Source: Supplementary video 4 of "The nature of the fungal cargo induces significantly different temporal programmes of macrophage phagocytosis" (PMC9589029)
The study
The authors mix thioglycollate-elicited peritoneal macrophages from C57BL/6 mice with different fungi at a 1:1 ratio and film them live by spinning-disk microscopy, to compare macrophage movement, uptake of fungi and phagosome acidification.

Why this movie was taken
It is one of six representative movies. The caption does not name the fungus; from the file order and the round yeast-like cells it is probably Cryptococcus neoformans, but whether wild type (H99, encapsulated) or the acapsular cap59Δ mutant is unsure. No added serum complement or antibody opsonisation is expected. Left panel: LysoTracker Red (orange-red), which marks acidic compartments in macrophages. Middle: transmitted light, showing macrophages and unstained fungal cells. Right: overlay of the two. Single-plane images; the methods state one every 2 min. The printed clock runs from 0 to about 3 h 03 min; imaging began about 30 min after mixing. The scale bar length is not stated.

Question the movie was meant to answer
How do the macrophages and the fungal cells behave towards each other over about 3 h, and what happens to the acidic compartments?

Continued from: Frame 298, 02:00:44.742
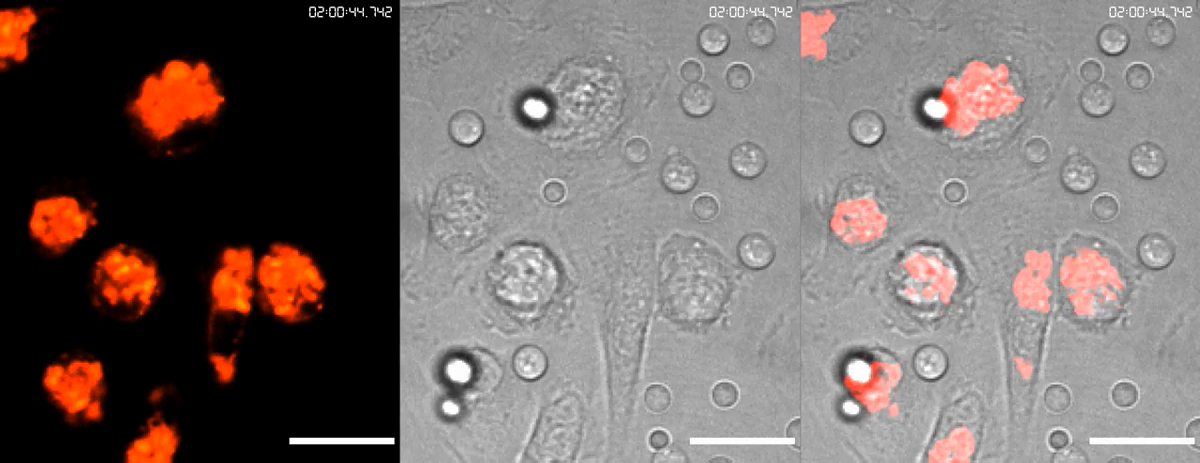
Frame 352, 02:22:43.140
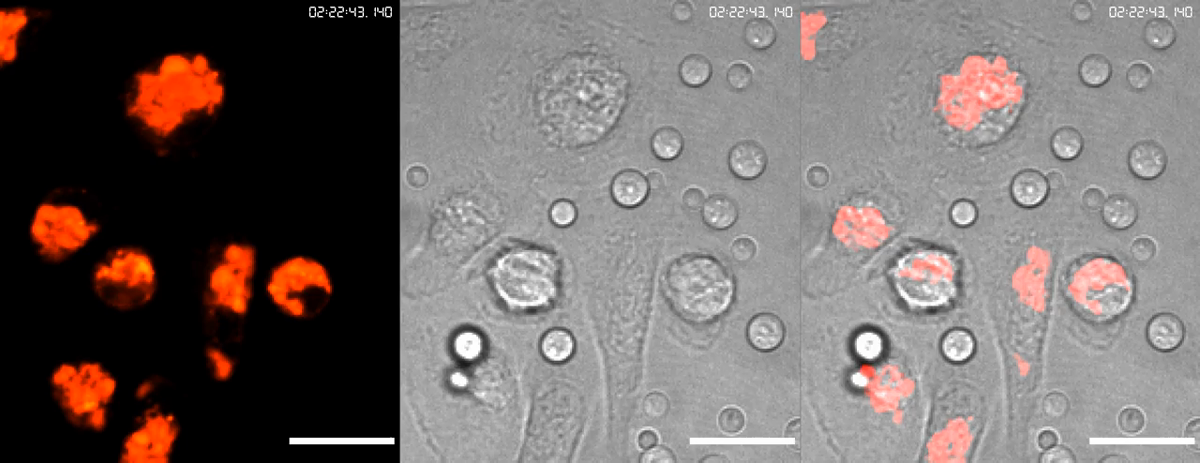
The upper macrophage loses its yeast without engulfing it, ending another long-lived surface contact. The yeast is still over the cell's flank at about 122 minutes but gone by 124, and no yeast-sized acidic ring is left behind. Simple release from weak binding fits better than uptake. The lower-left macrophage keeps its mother-bud pair, which swings around and back along the edge; its acidic cluster is not reorganised around them.

The central macrophage's respreading lasts most of this interval. It compacts briefly at 126 minutes, then flattens again from about 128 to 140, with acidic compartments spread across much of the body around a thin-rimmed dark region. By 142 minutes it is compact and refractile with its lysosomes gathered in one half. The faint signal in the other half is probably out-of-focus lysosomes.

The rightmost macrophage alternates between two states: at about 128 and 136 minutes it spreads and its lysosome-poor gap fills; in between and at the end it rounds and the gap reopens. Neither cell touches a recognisable yeast, so these changes probably reflect intrinsic adhesion and cortical activity, or stress, with acidity retained.

The budding free yeast meanwhile enlarges its bud from a small tip to a clear sphere roughly a third or more of the mother's diameter, so extracellular growth continues.

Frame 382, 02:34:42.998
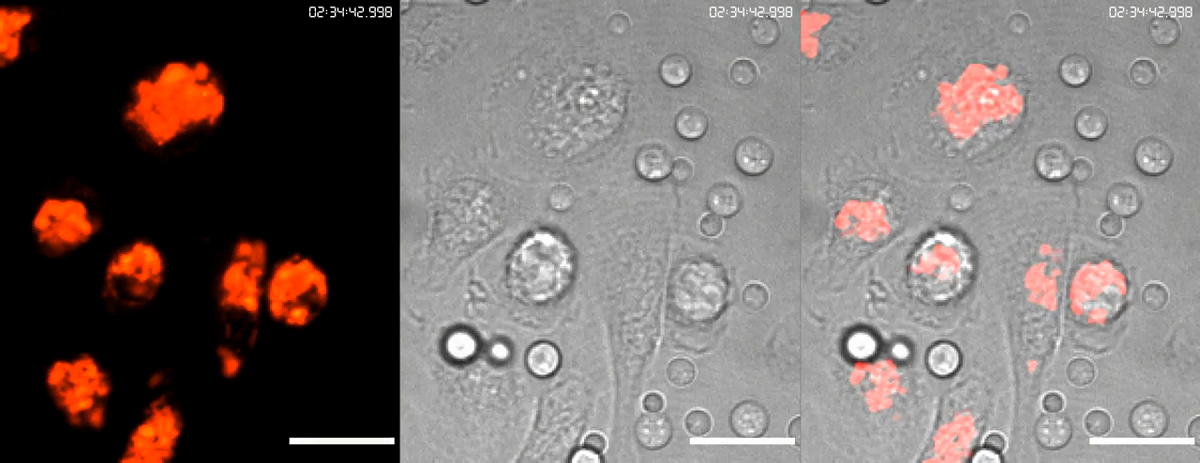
The macrophages still bind yeast only at the surface. The mother-bud pair crosses the lower-left macrophage's acidic cluster by 146 minutes, then swings outward and ends at its upper edge with the bud turned to the far side. Mother and bud still travel together, and the cluster neither follows nor surrounds them, so they are probably riding on a weak tether. A small free yeast touches the central macrophage's margin at 152 minutes and is clear of it two minutes later, without a cup.

The central macrophage stays rounded and refractile, with lysosomes gathered at one pole and a thin rim at the other. Two bright acidic puncta appear at that rim at 152 minutes, away from the yeast contact, and are not obvious afterward. They probably reflect resident vesicle traffic rather than phagosome maturation.

The rightmost macrophage ends with a broader thin margin around its compact body and lies closer to its elongated neighbour, suggesting that it is respreading. Its lysosome-poor gap narrows, again arguing against a fixed vacuole.

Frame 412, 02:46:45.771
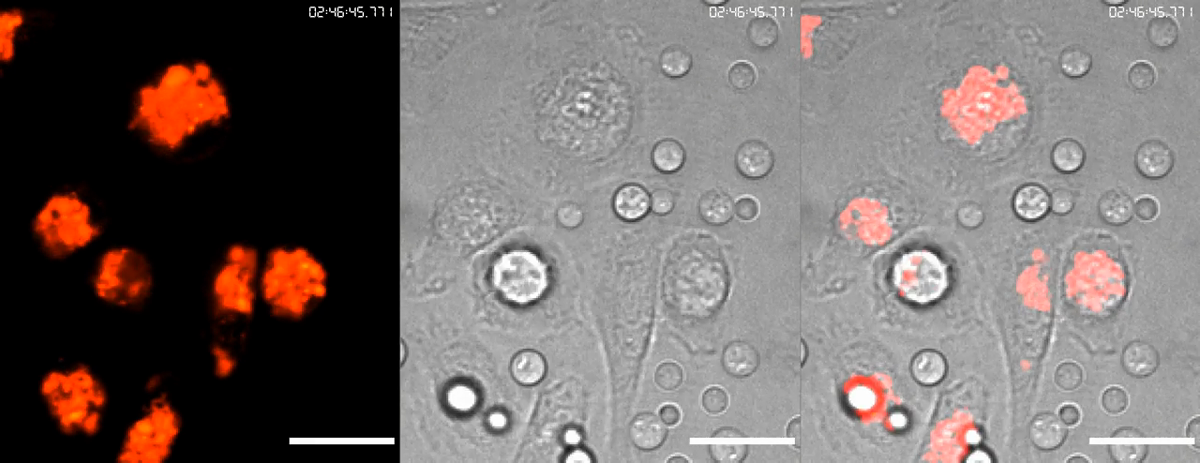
The central macrophage rounds more tightly, probably as its cortex contracts and adhesions loosen. It becomes almost circular and strongly refractile by 158 minutes. Its LysoTracker signal fades to a faint ring with a few puncta by 162, then partly returns at 166 as clusters on one side. Change in focal height would explain much of this fading; temporary loss of acidity cannot be excluded, but the recovery argues against lysosomal collapse. No yeast touches this cell.

The rightmost macrophage does the opposite: its lysosome-poor gap fills, reopens and fills again while the body flattens within a broader margin, supporting respreading.

The mother-bud pair moves from the lower-left macrophage's edge back over its acidic cluster. The vivid rim around the mother in the overlay is the underlying lysosomes seen through her dark refractile edge; LysoTracker alone shows no enclosing ring. Two refractile yeasts similarly overlie the bottom macrophage by 164 minutes. Surface riding remains likelier than engulfment. Elsewhere the free budding yeast's daughter reaches about 60% of its mother's diameter, so the fungus keeps growing outside the macrophages.

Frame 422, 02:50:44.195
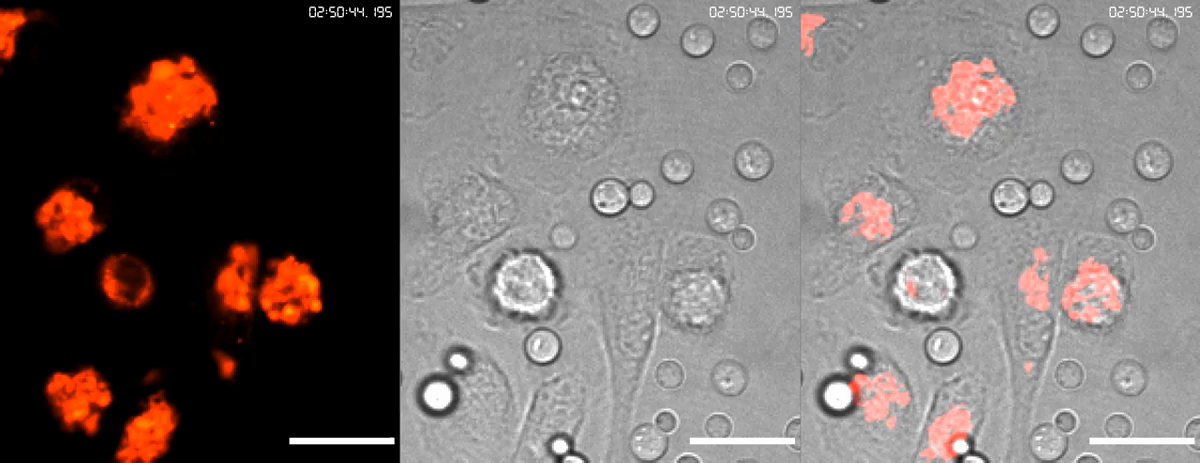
The mother-bud pair slides off the lower-left macrophage's acidic cluster, giving the best evidence yet that it was riding on top. The pair still overlies the cluster at 168 minutes; by 170 mother and bud lie at the outer edge, with the bud turned to the other side. LysoTracker leaves no ring with the mother and no yeast-sized hole in the cluster, so weak tethering fits better than phagocytosis.

The central macrophage stays rounded, while its one-sided acidic clusters break into small puncta and spread into a thin rim around a dark interior, probably the nucleus. Its roughened edge suggests ruffling or blebbing. A yeast nears its lower margin without a cup.

The rightmost macrophage opens a large lysosome-poor gap at 168 minutes, then acidic compartments cross and divide it. Its body becomes more compact and refractile within the thin margin, so the respreading I inferred has partly reversed.

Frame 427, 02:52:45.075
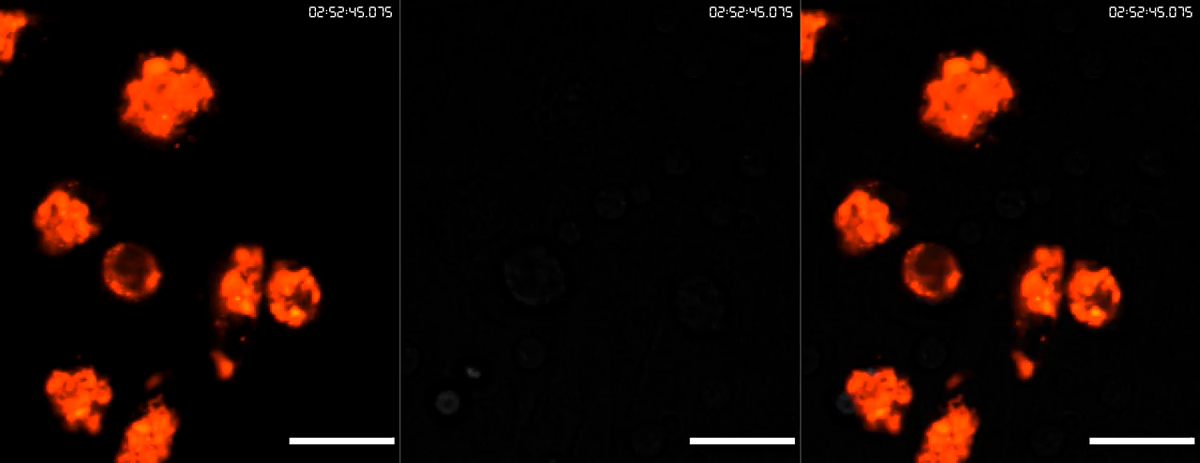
The macrophages keep their acidic compartments while shifting them, with no yeast-sized LysoTracker ring forming. Transmitted light has almost failed in this frame, so vanished cell margins and refractility are not biological changes, and new cups could be missed.

The central macrophage remains rounded and moves slightly. Its lysosomes form a more complete peripheral rim, with clusters at two places along the lower half and a dim interior. That rim follows the whole cell, so it probably shows lysosomes displaced around the nucleus rather than a phagosome. The yeast near its lower margin is faintly visible and slightly farther away, so that approach did not become attachment.

The mother-bud pair can still be made out at the lower-left macrophage's edge, shifted a little inward without an acidic ring. In the elongated macrophage, small acidic vesicles lie between the main cluster and the lower patch, probably in transit between them. The rightmost cell's gap persists but is narrower.

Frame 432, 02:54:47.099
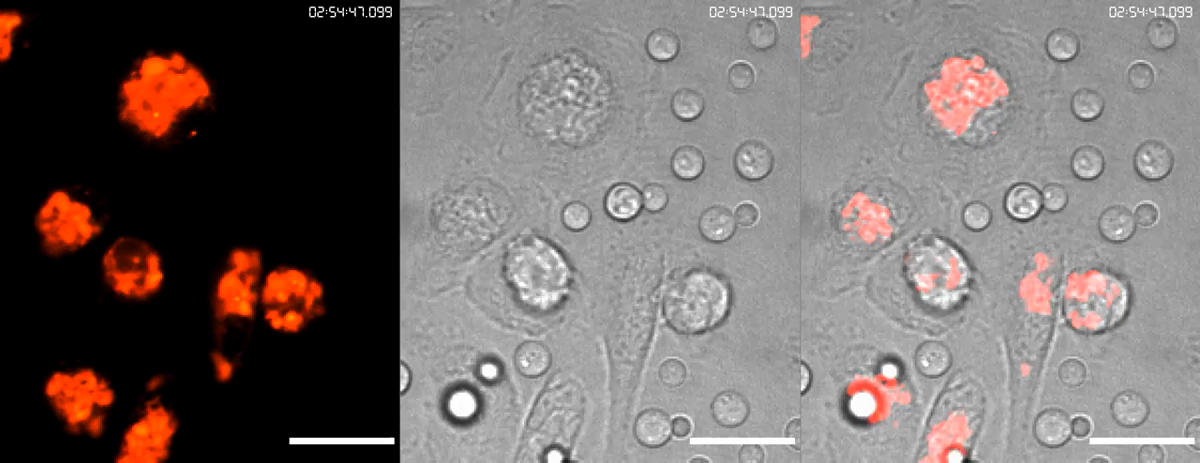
The central macrophage moves its lysosomes back inward from the peripheral rim and begins to spread. LysoTracker brightens into clusters along the lower half and one flank, with a small acidic body inside the still-dim upper region. Transmitted light has returned and shows a less refractile cell body with a broad thin veil extending from its lower flank, probably an actin-driven lamella. No yeast is resolved in the dim region, so lysosomes shifting around or over the nucleus remain likelier than phagosome maturation. The recovery again shows that acidity is retained. The yeast below remains free, beyond the veil.

The upper macrophage's acidic mass draws back from its lower right side, leaving one small vesicle beyond it. Granular cytoplasm still fills that side, so lysosomes have moved rather than the cell edge retracting.

The mother-bud pair shifts together further inward over the lower-left macrophage. The vivid crescent in the overlay is again underlying lysosomes seen through the mother's dark edge, without an acidic ring in LysoTracker, supporting continued surface tethering. No cup is visible on any macrophage, so the missed-cup possibility from the dark frame gains no support.

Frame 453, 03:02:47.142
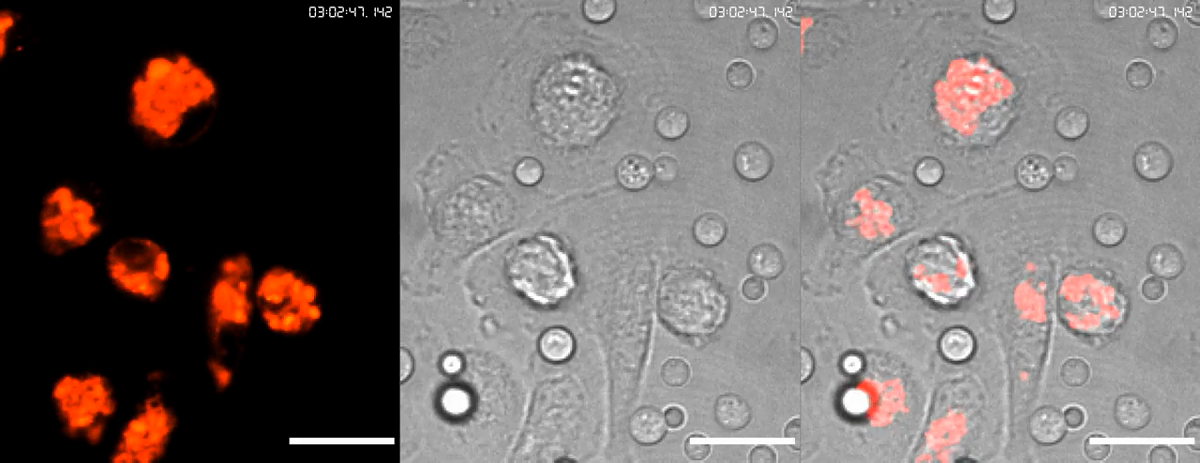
The macrophages end the three hours with active, acidic lysosomes and no recognisable engulfed yeast, so the sequence probably fails at firm binding or cup formation. A capsule or the lack of opsonins could explain this, but the movie cannot separate them. The mother-bud pair moves outward by 178 minutes, then back to the edge of the lower-left macrophage's acidic cluster, with the bud turning. The bottom macrophage's refractile yeast has gone from view by 176 minutes, leaving no acidic ring; it may have drifted out of the field.

The central macrophage keeps a rounded body but extends the thin veil far from its lower flank with a ruffled edge by 176–180 minutes; by the end part of that edge looks drawn back. Its lysosomes shift from a near-complete ring to one side, then the lower half and flank, around a dim interior, and do not enter the veil. The upper macrophage's clear zone gains a faint acidic rim as its main mass stays put, consistent with vesicles around the nucleus. The rightmost macrophage briefly elongates with a broad protrusion at 176 minutes, rounds again, then flattens and becomes less refractile. Protrusion in both cells suggests intact motility without uptake.

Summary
A macrophage normally binds a particle, wraps it in an actin-driven cup and acidifies the phagosome by lysosome fusion and proton pumping; LysoTracker reports the acidity. Here the macrophages already contain acidic endolysosomes at 0 min and keep them for three hours, but no engulfment is recognisable. Yeast instead make loose, mobile contacts, assuming the same yeast are followed. One touches the central macrophage from about 50 min, circles it and comes away by 98 min. Another sits at the upper macrophage's edge from about 56 min, slides over it from about 66 to 122 min and is gone by 124 min. A probable mother-bud pair lies beside the lower-left macrophage from the start, moves onto it at 26–30 min and stays to the end, turning and sliding on and off its acidic cluster. The lysosomes, meanwhile, move continually. The central macrophage shifts between rounded and partly respread states, its LysoTracker dim when it is most refractile and brighter when it flattens. The rightmost cell's lysosome-poor gap repeatedly opens as the cell compacts and fills as it spreads, probably over or beside its nucleus. Outside the macrophages, one free yeast grows a bud from about 106 min.

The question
The movie answers partly. Macrophages and yeast touch for tens of minutes or longer, but contact does not become recognisable uptake: yeast slide, turn and, in two cases, leave (98 and 124 min). Acidic compartments persist and rearrange, without a yeast-sized LysoTracker ring forming; the vivid crescents in the overlay are lysosomes seen through a refractile yeast's edge. The same dye can reveal such a ring: in another movie of this series (video 5), with smaller yeast, one inside a macrophage is clearly outlined. Some yeast there lack a ring, so absence of a ring alone does not exclude uptake. The central cell's signal falls by more than half and recovers, and tracks its refractility (r about −0.7) while most neighbouring cells stay near-constant, so rounding or focal height explains it better than lasting loss of acidity or bleaching. A single plane could miss small cups, and the first half hour was not filmed. The movie cannot identify the fungus or separate capsule masking from missing opsonins; in other work the capsule lowers but does not abolish uptake of unopsonised Cryptococcus by peritoneal macrophages (PMC3931709).

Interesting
1. The mother-bud pair stays on one macrophage for about two and a half hours while remaining mobile. When it slides off the acidic cluster at 170 min, no ring travels with it and no hole is left. This could be a weak, capsule-limited tether, or yeast trapped on a ruffling surface. I am fairly confident of surface attachment, unsure of its cause. Three-dimensional imaging with an outside-only yeast stain, with and without opsonin, would test it.

2. The central macrophage repeatedly rounds and respreads, continuing without its yeast, and extends a broad thin veil in the last minutes. This could be unstable adhesion, early stress or light damage. The shape changes are clear, their cause is not. Compare yeast-free and low-light controls with actin and viability reporters, plus ratiometric pH imaging to separate acidity from focal height.

3. A free yeast buds beside the macrophages: a tip at about 106 min grows to roughly 60% of the mother's diameter by about 162 min and stays attached. I am confident that this is growth, because the bud enlarges while moving with its mother. Other paired yeast do not clearly change in size. Whether the macrophages slow budding is unknown; track lineages with a cell-wall dye, with and without macrophages.

